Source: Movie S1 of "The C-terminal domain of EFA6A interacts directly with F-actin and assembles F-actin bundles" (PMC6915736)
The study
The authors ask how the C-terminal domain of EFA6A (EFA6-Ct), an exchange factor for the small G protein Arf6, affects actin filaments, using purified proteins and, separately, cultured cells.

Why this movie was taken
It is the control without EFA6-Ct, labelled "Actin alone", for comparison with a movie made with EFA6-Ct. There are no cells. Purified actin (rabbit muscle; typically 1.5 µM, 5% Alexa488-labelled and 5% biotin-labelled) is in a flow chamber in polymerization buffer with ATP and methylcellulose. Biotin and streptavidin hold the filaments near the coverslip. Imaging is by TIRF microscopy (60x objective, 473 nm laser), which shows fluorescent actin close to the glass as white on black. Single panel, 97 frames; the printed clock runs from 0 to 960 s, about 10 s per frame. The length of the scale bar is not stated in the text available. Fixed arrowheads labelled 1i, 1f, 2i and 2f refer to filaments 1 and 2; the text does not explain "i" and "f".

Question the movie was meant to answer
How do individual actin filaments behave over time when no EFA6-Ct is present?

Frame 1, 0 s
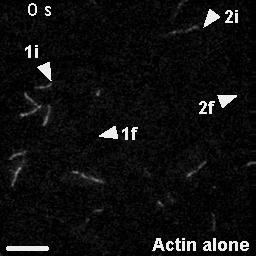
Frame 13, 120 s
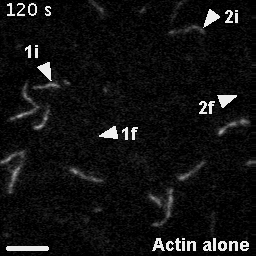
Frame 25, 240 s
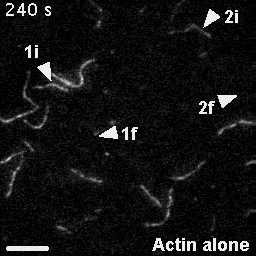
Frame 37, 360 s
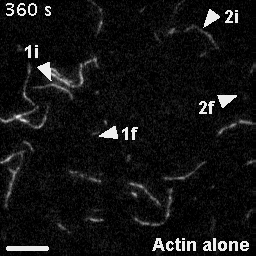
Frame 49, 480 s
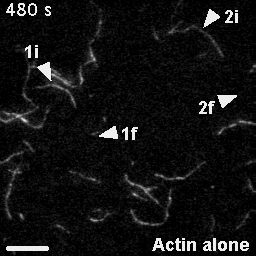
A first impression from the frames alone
A filament that does not elongate gains a much brighter partner, which grows along it and past its end. Seen: both ends of this filament are visible and neither advances from 0 to about 500 s, while filaments 1 and 2 and several others elongate. From about 500-520 s a brighter strand shows over its middle. One end of the strand advances along the old filament while the other stays put, and it passes the old end by about 850-880 s. Known: growing neighbours mean polymerizable monomer is available, and a blocked or damaged barbed end stops growth. Inference: the old filament has a blocked, damaged or surface-trapped barbed end but can still guide or capture a second filament. Since the partner starts over the filament's side, side-templated nucleation is a more speculative alternative to landing. The strand is far brighter than the old filament, so it may be more than one filament or less bleached actin.

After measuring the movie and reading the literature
New actin strand grows along a stalled filament
In purified actin without EFA6A protein, one filament that did not lengthen was overlaid by a new strand that began as a spot, crept along it at about ordinary growth speed and later became one of the brightest, fraying structures in view; this was seen once, and the cause was not tested.

What cannot be decided comes first. This is one event, in one of three static filaments of one movie. Polarity, two colours and a buffer without methylcellulose were not filmed, so its cause is untested.

Actin filaments lengthen at their barbed end when monomer is present, and in this actin-alone control four tracked tips do, at 0.057-0.090 px/s. The filament below 1f does not: both ends stay put for 500 s. Fig. 3C of the paper counts about one paused end in ten without EFA6-Ct, and occasional barbed-end pauses are described elsewhere. Why this one stalled is unknown.

At 480-520 s a spot appears on it, some 7 px inside its right end, and lengthens into a strand. Its right end stays fixed and its left tip follows the old filament at 0.081 px/s until 640 s, as an ordinary growing end would, and then at 0.044, slower than any other tip measured. Other filaments did not brighten over this interval. The start is therefore not a focus change or a whole filament landing. Zipping of a filament from solution remains possible, especially for the slow phase.

The first reader called the strand far brighter. It is so against the bleached, partly dimmed old filament. Against the whole field it is only at the 77th-86th percentile at 560-600 s and enters the top 5% from 640 s. It may begin as one filament and later hold several; it frays at 850-860 s. An off-axis halo, which I first read as filaments above the glass, is no larger for its peak than around ordinary filaments until after 800 s. Part of the growth past the old end is another filament arriving from below.

I infer a chance start followed by growth alongside, with depletion as the probable attraction. The chamber held 0.4% or 0.8% methylcellulose and 1 mM Mg2+, and overlap of filaments without crosslinkers is reported in similar buffer. Templated nucleation is not needed: 11-23% of the field was already covered, so one or two overlaps among about ten new starts are expected. Two other static filaments stayed bare.

Movie S2 does not repeat the sequence. Three short rods there are later overlaid, one almost full length within 10-30 s and one as the labelled bundle arrives, with a bundling protein present.

The observation stands, the 'guide or capture' reading is plausible but untested, and what is new beyond PMC3281059 is one recorded sequence. Its use is as a caution: apparent filament overlap in Movie S2 should be compared with an actin-alone rate, which this single site cannot supply.

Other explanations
1. Progressive zipping or descent of a filament already in solution, not polymerization: about 20%. For: the slower second phase and the late brightening; Movie S2 shows quick overlay at (50,140). Against: steady early advance at polymerization speed; halo/peak is ordinary until after 800 s.
2. Full-length landing as the start: about 5%. Spot start and 280 s of one-ended advance speak against it. It does occur in Movie S2.
3. Side-templated nucleation by the stalled filament: about 4%. Chance overlap suffices: occupied pixels were 11% of the field at 500 s, 23% within 3 px. About ten isolated new starts by eye would give one or two overlaps; an automatic count gave 40 at 200-800 s but includes advancing tips, and would predict more overlaps still. No excess over chance is shown.
4. A nearby small aggregate giving both bright starts: about 4%; not separable here.
5. Bleaching, focus or scaling as the whole cause: about 2%. Other filaments change by a median ratio of 0.99 over 470-590 s; these effects do exaggerate contrast with the old filament.
6. Regrowth of the old filament: rejected for the start, which is inside it and not at an end.

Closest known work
Nearest: PMC3281059 (opened in passages). TIRF of actin with 0.25% methylcellulose and 1 mM Mg2+: bundles, scored as overlap of two or more filaments, form without crosslinkers. Same kind of overlap and buffer; left as new is only the one recorded sequence of spot start and one-ended advance along a stalled filament.
PMC2443286 (opened in passages): methylcellulose above 0.2% bundles F-actin; rheology, not single filaments.
PMC4375888 (opened in passages): occasional barbed-end pauses and mostly inactive pointed ends on tethered filaments; no partner filament in the passages read.
PMC5187503 (opened in passages): model of growing filaments that bundle irreversibly on contact.
PMC9479110 (opened in passages): filaments joining bundles, with fascin.
PMC9481034 (opened in passages): methylcellulose asters; only speculation about templating in the passage found.
PMC10216264 (opened in passages): crowders kept below the bundle-inducing level.

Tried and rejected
Automatic start counts: 107 in a check, mostly tips and noise; 40 after a stricter rule in a check, still including advancing tips. Neither is a clean chance test. First reference kymographs had wrong coordinates, redrawn in a check. First tip fits for filaments 1 and 2 locked on the arrowheads and gave zero, refitted in a check. Halo as evidence for filaments above the glass: withdrawn before about 860 s, because halo/peak matches ordinary filaments. Two filaments from the outset: withdrawn, because early brightness is at the 77th-86th percentile of the field. Stepwise filament counting was not tested. Brightening scan: this site is the main sustained interior one in Movie S1 at 470-830 s; Movie S2 has more and larger ones. Neighbouring frames are correlated (lag-1 0.64), so timings are good to about 20-30 s.

